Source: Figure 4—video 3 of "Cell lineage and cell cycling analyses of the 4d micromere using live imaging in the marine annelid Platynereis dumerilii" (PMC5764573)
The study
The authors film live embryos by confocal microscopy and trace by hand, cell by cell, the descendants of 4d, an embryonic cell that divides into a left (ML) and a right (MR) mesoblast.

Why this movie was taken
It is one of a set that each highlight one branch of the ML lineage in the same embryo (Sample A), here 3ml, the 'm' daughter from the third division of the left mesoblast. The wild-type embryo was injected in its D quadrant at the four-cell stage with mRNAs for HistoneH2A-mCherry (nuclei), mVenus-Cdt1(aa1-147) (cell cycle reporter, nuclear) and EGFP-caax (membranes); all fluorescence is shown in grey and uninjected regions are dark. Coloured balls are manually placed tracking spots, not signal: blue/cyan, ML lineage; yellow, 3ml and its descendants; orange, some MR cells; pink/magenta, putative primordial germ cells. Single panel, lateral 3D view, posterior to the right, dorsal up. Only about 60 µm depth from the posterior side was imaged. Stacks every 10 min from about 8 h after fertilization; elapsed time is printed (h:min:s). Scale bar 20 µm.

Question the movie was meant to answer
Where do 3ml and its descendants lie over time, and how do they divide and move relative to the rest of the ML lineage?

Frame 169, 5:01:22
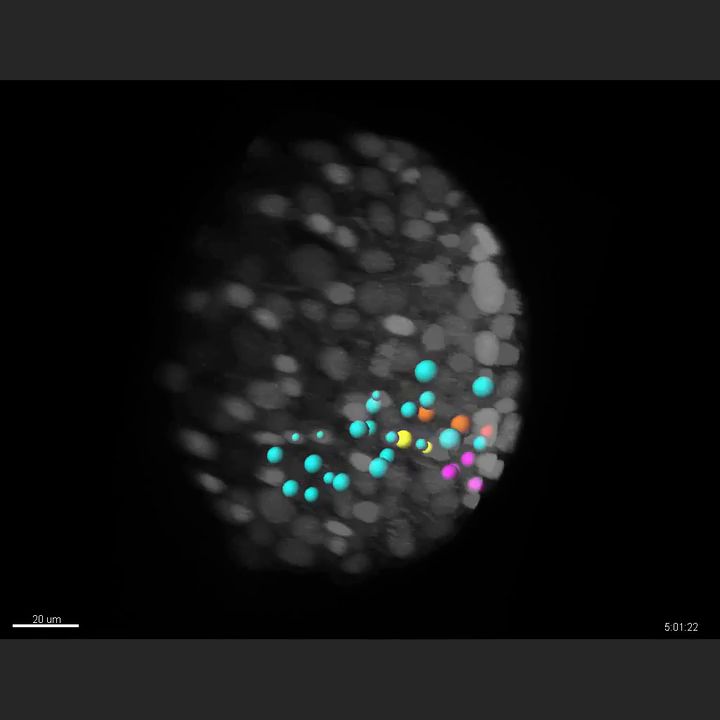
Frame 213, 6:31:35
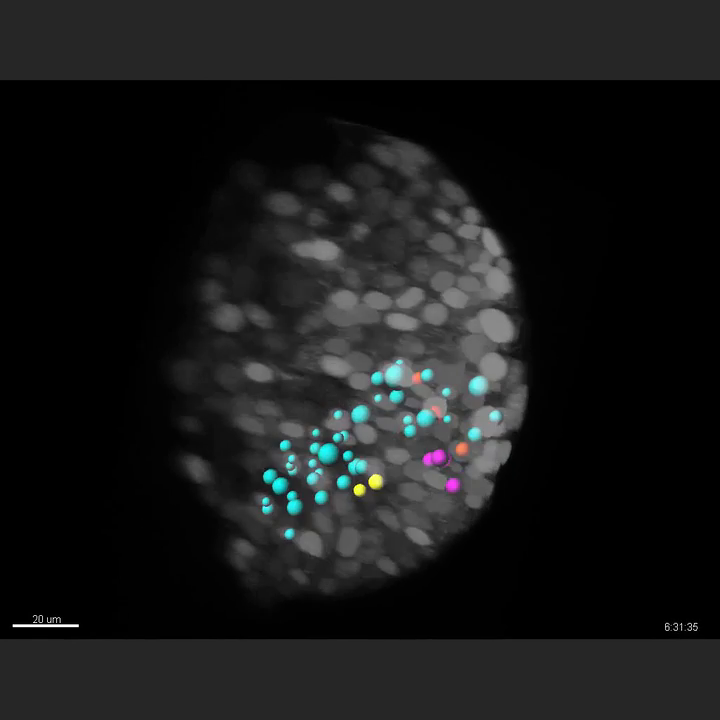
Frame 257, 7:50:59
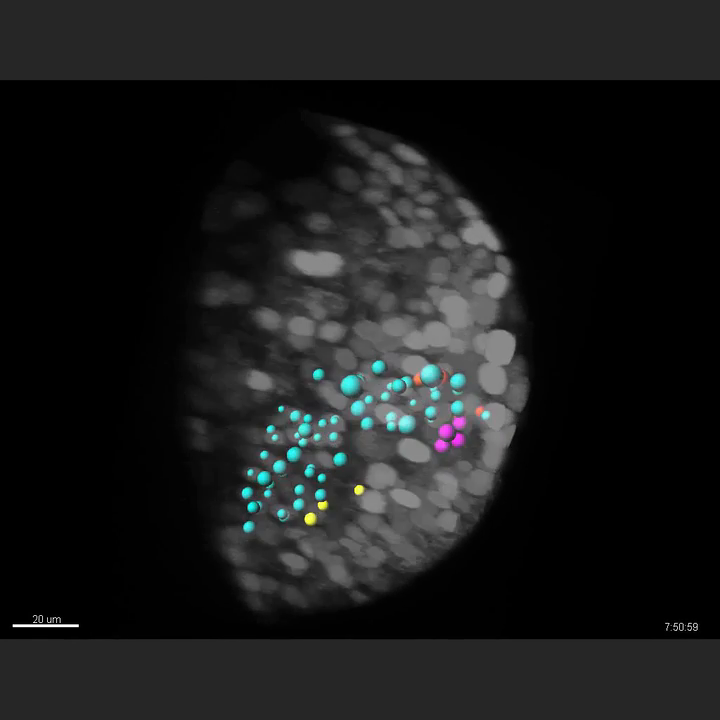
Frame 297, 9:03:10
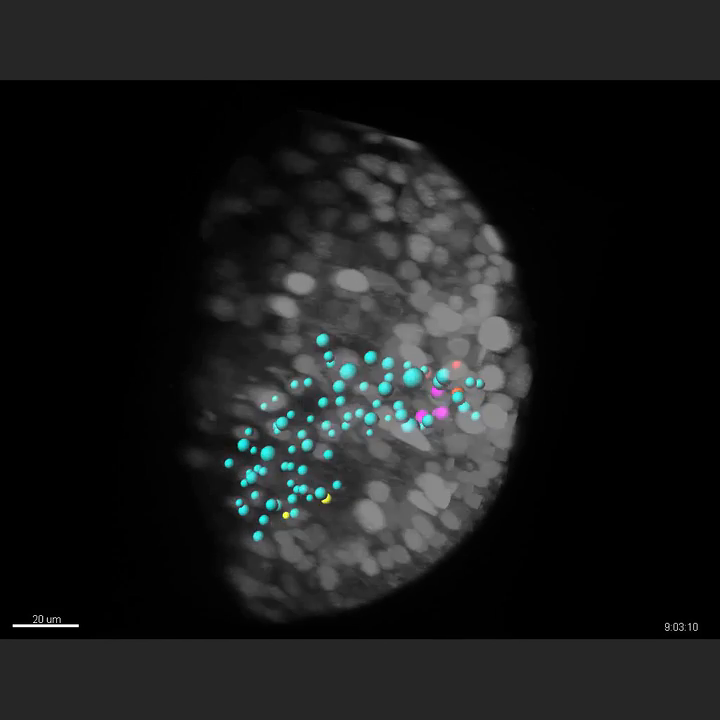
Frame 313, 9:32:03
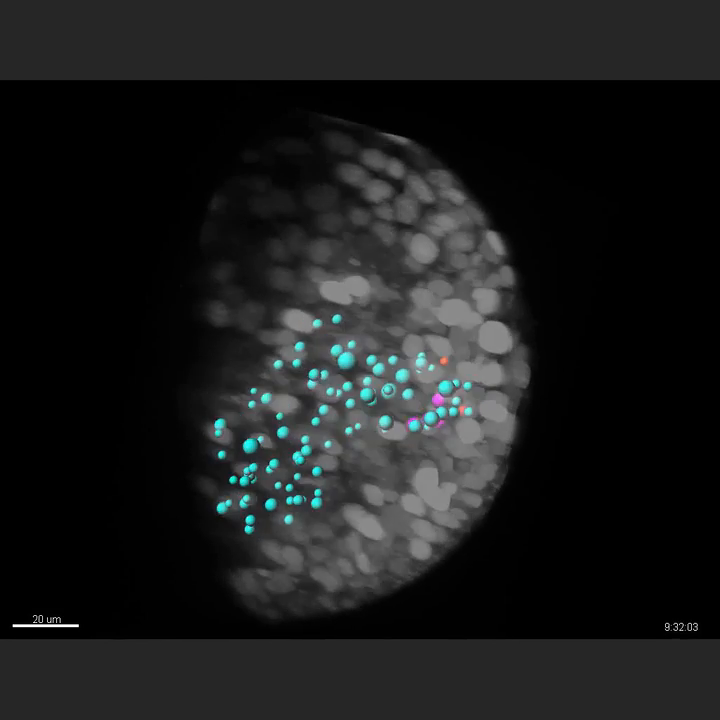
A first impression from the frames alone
Two large dorsal ML cells appear to persist at nearly constant spacing among multiplying small cells, like secondary stem cells. Frames: two conspicuously large markers remain along the dorsal side from about 6:02 to 9:13, roughly 20 to 27 µm apart in projection, while many small markers accumulate between and below them. Throughout this time ML's named stem line, 8ML, is a small posterior cell that is mostly silent. Inference: stem-like budding may have passed from the retained line to large daughters such as 7ml or 8ml, each keeping most of its volume at successive divisions. That would separate 'stem line by name' from 'stem-like by behaviour'. The identity of the two cells between contact-sheet frames is not proven.

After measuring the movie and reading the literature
Segment founder cells keep a large, fast-dividing daughter
In one marine worm embryo, the founder cells of the second and third body segments each carry one cell line that divides about every 40 minutes for several hours and keeps a large marker, while its sister cells wait longer to divide; whether each division is truly unequal in size is not shown.

What the claim lacks comes first. A stem-like reading needs repeated unequal divisions, a constant axis, counterparts in other embryos and a fate difference. Sizes could be read for 5 sister pairs: 1 clearly unequal, 2 mildly, 2 equal. Axis, right side, other embryos and fate were not tested. An attempt to see the cells in the raw movie failed.

What is seen is narrower. The two large dorsal markers are real. The anterior one belongs to 7ml, the posterior one to 8ml. The 7ml marker stays near 10-11.5 px radius to tp51 apart from a dip to 8.9-9.4 at tp42-45, then shrinks; its detected clone grows from 3 spots to 14. The 8ml marker stays at 10.1-10.8 px from tp25 to tp45. Their separation is 20-28 um from f191 to f243. At tp45-46 the 8ml cell gives two nearly equal spots, and constant spacing no longer holds. 8ml also has a second large cell, and 6ml shows large spots too, so 'two cells' is incomplete.

These cells do divide. In Fig 7A, read by eye, the 7ml line divides every 36-51 minutes from tp20 to tp50, and the 8ml line every 36-57 minutes from tp25 to tp55. Of 13 sisters born through tp45, 12 can be scored, and all 12 wait longer than the line's own next cycle. But only 5 of 12 wait more than three times as long; 7 wait about 1.5-2.1 times. The authors chose the plotted line as the larger sister, or the posterior one if equal.

So a fast line with slower sisters is well supported in 2 clones of 1 embryo. Repeated size inequality is only partly supported, since spots were sized by hand and some small ones sit well inside larger nuclei. The cause is untested: large cells may simply cycle faster, although two equal pairs with unequal waits argue mildly against size alone.

A handover from 8ML is unlikely, because 6ml and 7ml begin before or as 8ML is born. The contrast between slow 8ML and fast 8ml is the paper's own, and it shows fast cycling of the 8ml/8mr line in Samples B and C without sisters or sizes.

The source plots this pattern; I found no text naming it, but part of the Discussion and Fig 6 itself were not opened. The nearest opened outside paper, PMC3724503, describes budding by 4d teloblasts, not by their blast cells. I rate this a modest, possible new case of teloblast-like behaviour that needs cell volumes from the public stacks.

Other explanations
(a) The large cells do not divide: rejected by the tree and FUCCI traces; 0.03.
(b) Different cells take turns being largest: unlikely for 7ml to tp51 and 8ml tp25-45, though a ten-minute gap and a tracker that favours large spots leave some room; true for 8ml after tp45-46; 0.15. Which of the two equal 8ml cells at tp29 is the plotted line was assumed, not shown.
(c) Annotation: spots on the measured lineages were fitted by hand just under nuclear size; some small spots sit well inside larger nuclei, which exaggerates size differences. It cannot produce the tree timing; 0.3 as the main source of the size impression.
(d) Large cells just cycle faster, no stem identity: not excluded, predicts much the same ladder, though equal pairs with unequal waits count mildly against it; 0.4.
(e) Tracing losses or tree drawing order: order cannot create long undivided sisters, but missed late divisions could; 0.1.
(f) Stem behaviour handed over from 8ML (first reader): 0.1, since 6ml and 7ml start too early.

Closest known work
Nearest: PMC5764573 (source, opened). Same cells and same tree; it names ML the teloblast and 5ml-8ml primary blast cells, and plots the ladders. Left as new: only the reading that 7ml and 8ml contain a fast, large-marker line whose sisters are slower (12 of 12), which I did not find stated.
PMC3724503 (Crepidula 4d, opened at keyword passages): repeated budding by the 4d teloblasts themselves, with leech M teloblasts reviewed; not by blast-cell daughters.
PMC3348064 (Platynereis germ cells and growth zone, only the search abstract seen): quiescent germ cells versus somatic stem cells, not 7ml or 8ml clones.
Fischer and Arendt 2013 and leech primary m blast-cell papers did not surface in the searches, so an earlier description cannot be ruled out.

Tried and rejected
First spot detection returned no output. A low-radius-weight tracker jumped to siblings; the radius-weighted one is biased towards large spots, still took a sibling at tp22-25 for 7ml, and is unreliable for 8ml after tp45. Detected spot counts are lower bounds because balls overlap. Two stacks near f191-197 look almost identical, so tp may be off by one. Posterior and lateral stack numbers also differ by one after that point. Matching retained cells to the raw Sample A movie failed. Division orientation, right side, and Samples B and C sisters were not measured.

